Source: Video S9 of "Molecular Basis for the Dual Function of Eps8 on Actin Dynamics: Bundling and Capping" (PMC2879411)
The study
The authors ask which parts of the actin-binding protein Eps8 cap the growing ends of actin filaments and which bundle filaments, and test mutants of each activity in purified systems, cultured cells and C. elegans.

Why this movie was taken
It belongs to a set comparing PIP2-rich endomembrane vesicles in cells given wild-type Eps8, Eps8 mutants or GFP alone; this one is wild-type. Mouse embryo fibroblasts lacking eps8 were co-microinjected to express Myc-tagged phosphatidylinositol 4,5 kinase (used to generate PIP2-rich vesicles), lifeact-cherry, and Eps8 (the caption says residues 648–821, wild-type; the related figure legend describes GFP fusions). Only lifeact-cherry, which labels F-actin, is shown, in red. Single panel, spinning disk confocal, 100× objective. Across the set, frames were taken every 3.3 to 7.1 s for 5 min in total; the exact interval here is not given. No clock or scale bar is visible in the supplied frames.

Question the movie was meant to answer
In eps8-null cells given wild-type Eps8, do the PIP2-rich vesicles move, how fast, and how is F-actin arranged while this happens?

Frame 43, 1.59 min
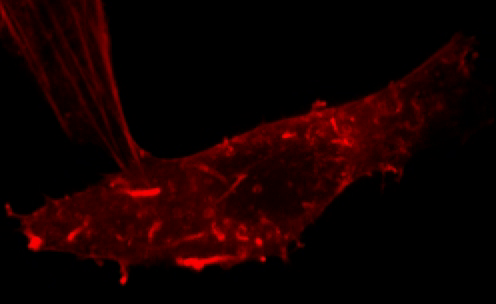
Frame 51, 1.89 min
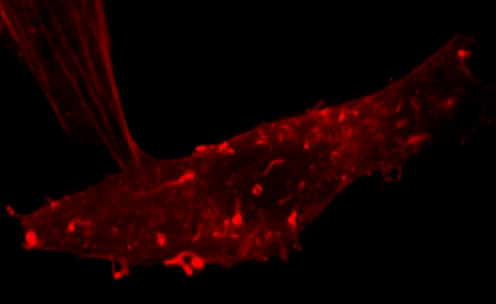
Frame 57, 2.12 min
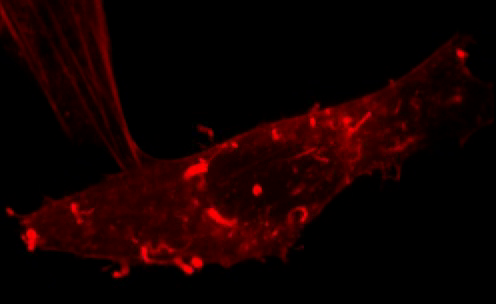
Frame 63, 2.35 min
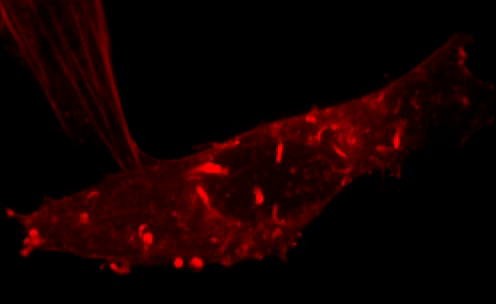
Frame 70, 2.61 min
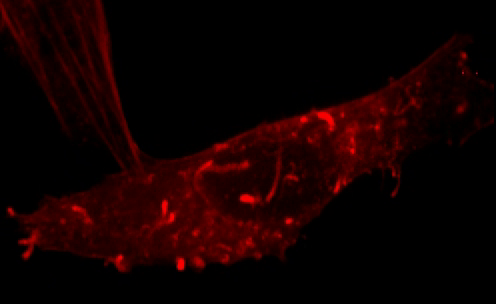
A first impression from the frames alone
A nearly stationary actin ring becomes a filled spot and then a one-sided rod. Seen: a faint ring at 1.55 min sharpens by 1.86-1.97 with almost no displacement, fills to a dense spot by 2.12, stretches into a rod by 2.27-2.42, then turns and creeps by 2.61. Known: beads and vesicles coated with nucleators can hold a symmetric actin shell before it breaks and propulsion starts. Inference: this may be the whole sequence at a single endomembrane vesicle in a cell, with a shell lasting over half a minute. The notes mention both readings, but the order (ring, filling, rod, creeping) makes it the best place in the movie to test symmetry breaking. A comet seen end-on and then tipping could give the same images.

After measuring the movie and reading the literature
A still actin ring turns into a comet
In one fibroblast an actin ring stays in place for about 40 seconds while brightening about nine-fold at constant width, then fills in, stretches into a comet-like rod and creeps away; one object in a second cell goes through the same order, but a slow comet seen end-on cannot be ruled out in either.

No movie here has a z-stack or a membrane marker, so the decisive test between a launching vesicle and a comet seen end-on could not be run. The one testable sign of shell rupture, a rim gap before movement, came out negative.

What is seen is clear. Cells that make too much PIP2 fill with membrane vesicles riding on actin comets. After removing duplicated frames, one isolated object over the nuclear area can be followed. It appears at 88 s as a faint disc. Over 40 s its centre moves by about 2 px and its outer radius stays at 4.75-5.25 px, while its lifeact signal rises nine-fold, nearly in a straight line (R2 0.991). A hole sharpens (centre/rim 0.64 at 111 s) and fills (0.99 at 125 s). The object then lengthens, moves down, turns by about 90 degrees and creeps at about 0.6 px/s. Clipping begins only at frame 54, so the rise and hole are real; the later plateau is partly clipped.

The interpretation is partly supported. Against a cracking shell, the rim becomes more even before elongation (CV 0.19 to 0.05) and the coat does not thicken outward as on beads. In a simple model a closed shell of fixed shape keeps its hole, while an end-on comet crossing focus slowly gives a ring that fills at constant width. Another moving object in this movie became a ring within about 3 s.

For build-up and launch: the object starts as a full-width filled disc, unlike the modelled crossing comet. In Video S11 (delta-cap), another ring keeps its size for about 43 s, first flat, then rising 2.8-fold, before filling within about 5 s and becoming a lateral rod. That rod then fades without a lasting bright head, which also fits loss of focus, and its centre fit is noisy.

The count is small: 2 full sequences, 1 each in 2 of the 5 movies of this set. Of 6 ring-like objects viewed, 3 did not launch and 1 came from a moving object. The automatic searches missed the known event, so there is no frequency and no WT-mutant comparison. I put build-up and launch at about 60% and an end-on comet at about 30%. The vesicle, the trigger and any role of Eps8 are untested.

Fig. S7 and the text passages read describe comets and speeds, not launching; Fig. 7 shows beads. Symmetric coats before propulsion are well known on beads, and the nearest paper calls them unlikely on vesicles. This is a candidate new case of a known kind.

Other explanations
1. End-on comet crossing focus slowly, then tipping: about 30%. FOR: the model reproduces constant outer radius and the ring-to-filled order with rising total; an axial speed of about 1 px per image would suffice, comparable to the later creep of 2 px per image (inference); no rim gap; another moving object in S9 (f70-73) became a ring within about 3 s, then a crescent; the S11 rod fades. AGAINST: full-width filled disc at the start, straight-line rise for 40 s, S11 ring dwelling for about 43 s. A front actin cap would weaken the first of these. Not excluded.
2. Actin coat on a vesicle whose lumen shrinks or is compressed: about 7%. FOR: modelled lumen shrinkage at nearly fixed outer size fills the hole. AGAINST: does not alone give the rod and creep.
3. Coincidence of separate structures (podosome-like dot, another comet arriving): about 2%. AGAINST: continuous isolated track in every unique frame f39-75 over a dark area.
4. Pixel artefact (clipping, duplicates, bleaching, global focus change): about 1%. Duplicates removed; clipping begins at f54; whole-frame signal falls while this rises.

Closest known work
Nearest: PMC2738636 (passages opened; Dayel 2009). Uniformly ActA-coated 5-um beads build a symmetric shell that cracks when its thickness is about the bead radius; the bead leaves with a comet. Same: symmetric stage, then one-sided motion. Different: beads in vitro over minutes, visible crack and outward growth, neither seen here. It states that motile vesicles have asymmetric nucleators and so are unlikely to build symmetric shells. Left as new: a candidate symmetric stage on (inferred) vesicles in living cells, 2 events, without rim crack.
PMC5674896 (passages opened; Daste 2017): liposomes accumulate actin and form comets in extract; OCRL-deficient cells have rocketing vesicles. No ring-to-comet time course in the passages read.
PMC2921345 (passages opened): Toca-1/N-WASP vesicles with comets, about 60 nm/s; birth from tubules, no ring stage in the passages read.
PMC3236215 (passages opened): Listeria actin clouds versus tails; no vesicle launch.
PMC8590015 (macropinosome actin) and PMC2737101: search results only, not opened.
Older non-open papers on PIP5K-driven rocketing could not be searched, so an earlier description may exist.

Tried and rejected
The ring detector gave no output, then ran but did not list the known target; used only to pick candidates to view. A growing-stationary-spot search did not list the target among those printed, and most hits viewed were passing comets or static dots; its counts are not used. One S13 spot at (367,217) grew 5.7-fold in place and faded with no ring or rod seen: growth alone does not lead to launch. First S11 centroids were pulled by a bright neighbouring comet, so the centre was refitted; frames before f13 are obscured. A search for a rim gap before movement found the opposite. S13 rings at (250,188) and (343,137) and the S12 object at (271,304) persist without launching in view; S10 candidates were not clean sequences. The simulation uses guessed PSF, geometry and pixel size: a plausibility check only.

